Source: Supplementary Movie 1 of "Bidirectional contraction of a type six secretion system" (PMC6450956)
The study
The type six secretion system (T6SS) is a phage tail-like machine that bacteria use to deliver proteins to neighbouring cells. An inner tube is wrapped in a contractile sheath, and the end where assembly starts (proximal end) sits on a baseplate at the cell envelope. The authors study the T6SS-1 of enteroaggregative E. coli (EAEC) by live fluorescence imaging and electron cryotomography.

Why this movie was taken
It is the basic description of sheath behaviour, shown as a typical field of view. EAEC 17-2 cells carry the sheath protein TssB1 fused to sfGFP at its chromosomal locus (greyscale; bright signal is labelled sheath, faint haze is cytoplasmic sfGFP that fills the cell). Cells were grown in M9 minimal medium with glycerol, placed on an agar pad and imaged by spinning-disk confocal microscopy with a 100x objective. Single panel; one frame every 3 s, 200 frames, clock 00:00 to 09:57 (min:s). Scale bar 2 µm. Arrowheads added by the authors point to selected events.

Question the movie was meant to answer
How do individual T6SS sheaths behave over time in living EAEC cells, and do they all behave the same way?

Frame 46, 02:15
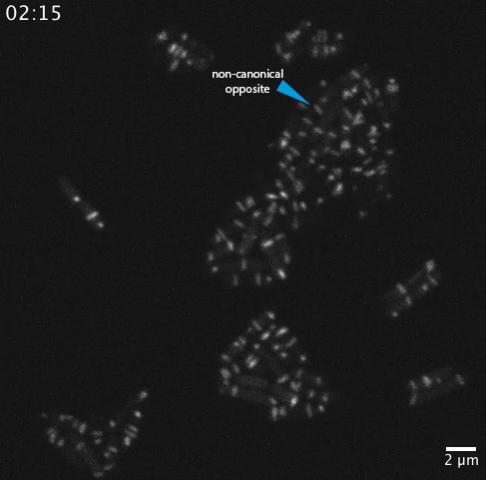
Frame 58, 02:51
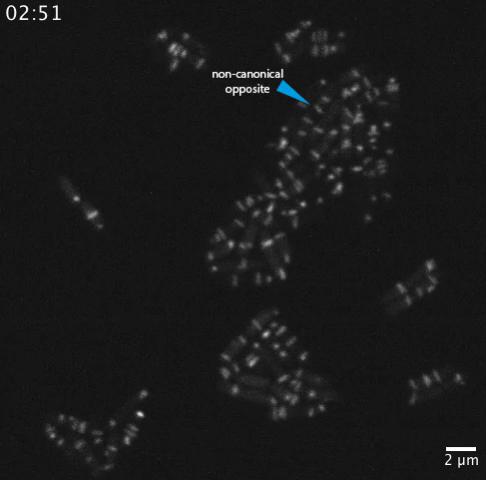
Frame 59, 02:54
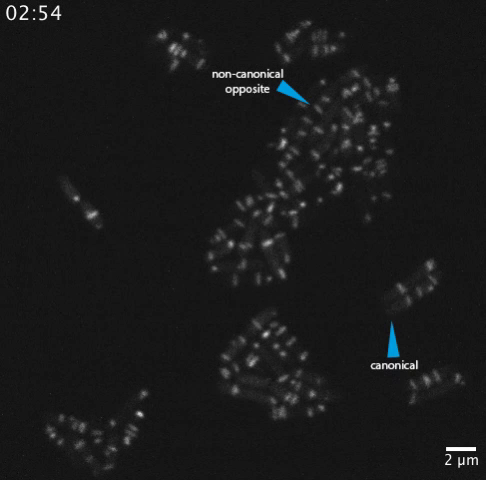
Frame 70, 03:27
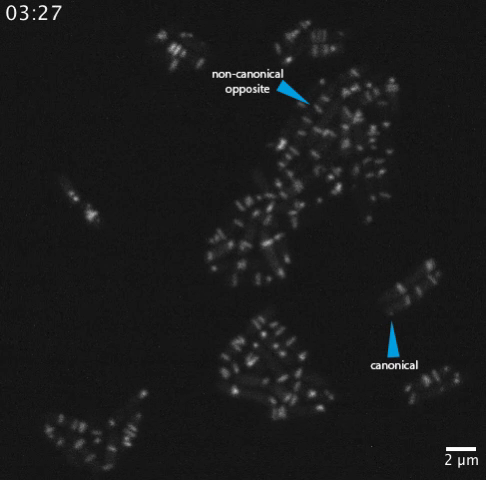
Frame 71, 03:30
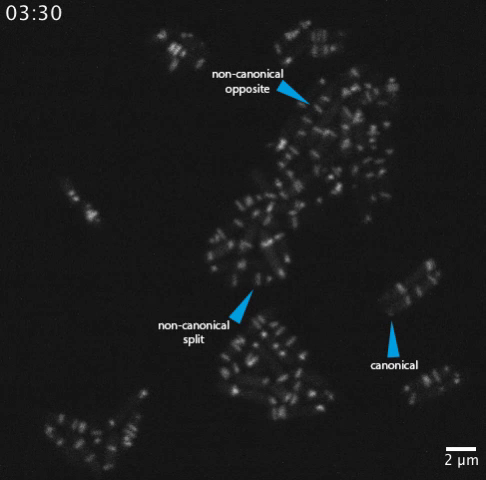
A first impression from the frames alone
A sheath collapses to the end it reached last, away from where its assembly started. Growth begins on the inner side of the cell at 01:27 and reaches the outer side about half a minute later. The rod waits to 04:51, and by 04:54 it is a focus about half as long at the outer end, with the starting end empty. Established models have the sheath contract onto its baseplate. Here the baseplate link apparently failed while the far end held. The firing direction therefore seems to depend on which anchor gives way, and an opposite shot may leave the tube behind or undelivered.

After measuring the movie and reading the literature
Sheath collapses toward its far, last-built end
A bacterial molecular spring built from one side of the cell to the other suddenly shortened onto the side it reached last, which is one of the two unusual contraction types that the source paper itself discovered, labelled in this movie and counted.

What cannot be tested comes first. The movie carries no baseplate, TagA or tube label, so why this sheath fired outward, and whether anything was delivered, are outside its reach. What it shows is a contraction direction, in one event.

That event is real, and it is the paper's own headline finding. EAEC builds a T6SS sheath from a baseplate at one side of the cell, and classically the sheath contracts back onto that baseplate. The rod beside the 'non-canonical opposite' arrowhead does the reverse. Its first focus appears on the inner side at frames 29-30; that edge stays put while the other advances until about frame 40, some 30 s later. The rod stays near 0.6 µm until frame 98. At frame 99 (04:54) it is a brighter focus about 0.35 µm long; the outer edge has hardly moved and the inner edge has retreated about 0.3 µm. Neighbours do not shift and frames do not repeat. Integrated signal rises transiently rather than staying constant, the one measurement that leaves some room for a second sheath.

The same measurement gives the other answer when it should. The canonical event in this movie ends on its starting side, as do 3 of 3 canonical clips in Movie 2, while 4 of 4 opposite clips there and 1 of 1 spheroplast event in Movie 3 end on the last-reached side. All were chosen by the authors, so they say nothing on frequency. Rods in the non-contractile mutant stay extended.

The reader's interpretation holds in part. Attachment of both ends is supported by the paper's tomography and by opposite contractions falling from 15% to 2-4% without the TssA1 C-terminus or TagA. Failure of the baseplate link is not shown: the inner end is in place to the last extended frame. The authors suggest that a TssA1-TagA complex could trigger contraction distally. In V. cholerae lacking TagA, detached sheaths did not contract at once, so detachment alone may not suffice, though that is another organism and a mutant. Also awkward for a neat account, the paper's plot shows 1% opposite events in V. cholerae where its text says none.

The source reports the phenomenon in its title, plots it in Fig. 1b and Supplementary Fig. 1d, and counts 17% of 593 events. It has already scored the tagA deletion that the reader proposed, and itself poses the tube-ejection question, which PMC6745524 still called open. The finding is accurate but not new.

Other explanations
(1) Polarity misread: against, inner edge fixed and outer edge advances; 2%. (2) The focus is a second sheath: against, rod disappears and focus appears in the same 3 s interval on one axis; for, the 17-52% signal rise, perhaps a focus change, untested; 3%. (3) Stage or cell shift: against, neighbours stay put; under 1%. (4) Split contraction with an out-of-focus proximal piece: no residual inner focus seen, but one plane cannot exclude it; 3%. (5) Contraction onto the baseplate followed by transport across the cell within 3 s: first contracted frame is already at the outer end; under 3%. (6) Mechanism: proximal anchor released first, then collapse; same picture at 3 s, not excluded, about 40%.

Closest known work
PMC6450956 (source, opened): same phenomenon, same movie, same labelled event; nothing is left as new. PMC6745524 (opened by passages): nearest other paper; cites non-canonical contractions as one-third of E. coli events, says TagA is needed and secretion by them remains to be shown. It differs in organism (V. cholerae, P. aeruginosa) and reports ΔtagA sheaths that detach from their anchor WITHOUT immediate contraction, which bears against detachment alone firing a sheath. PMC7545191 (opened by passages): V. cholerae TagA/TssM, relocation of a sheath base; no distal contraction in the passages returned. PMC7896307 (opened by passages): TagA clamps the distal end; direction not addressed in passages returned. Santin 2018 is known only as cited in these papers.

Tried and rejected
Drift, brightness and repeated frames: none explains the step. Second-sheath rival by integrated signal: not supported, though signal is not conserved. Early lifting of the proximal end in frames 93-98: none beyond 0.5 px, weak evidence at 3 s. First crops of the canonical and split arrowheads were misplaced; the canonical one was then scored, the split one not. My first report gave V. cholerae as 0 of 292 from the text; the plotted figure shows 1% opposite, now corrected. V. cholerae and TssA1[1-392] directions were not rescored. Searches for delivery by distal contraction gave no direct test.

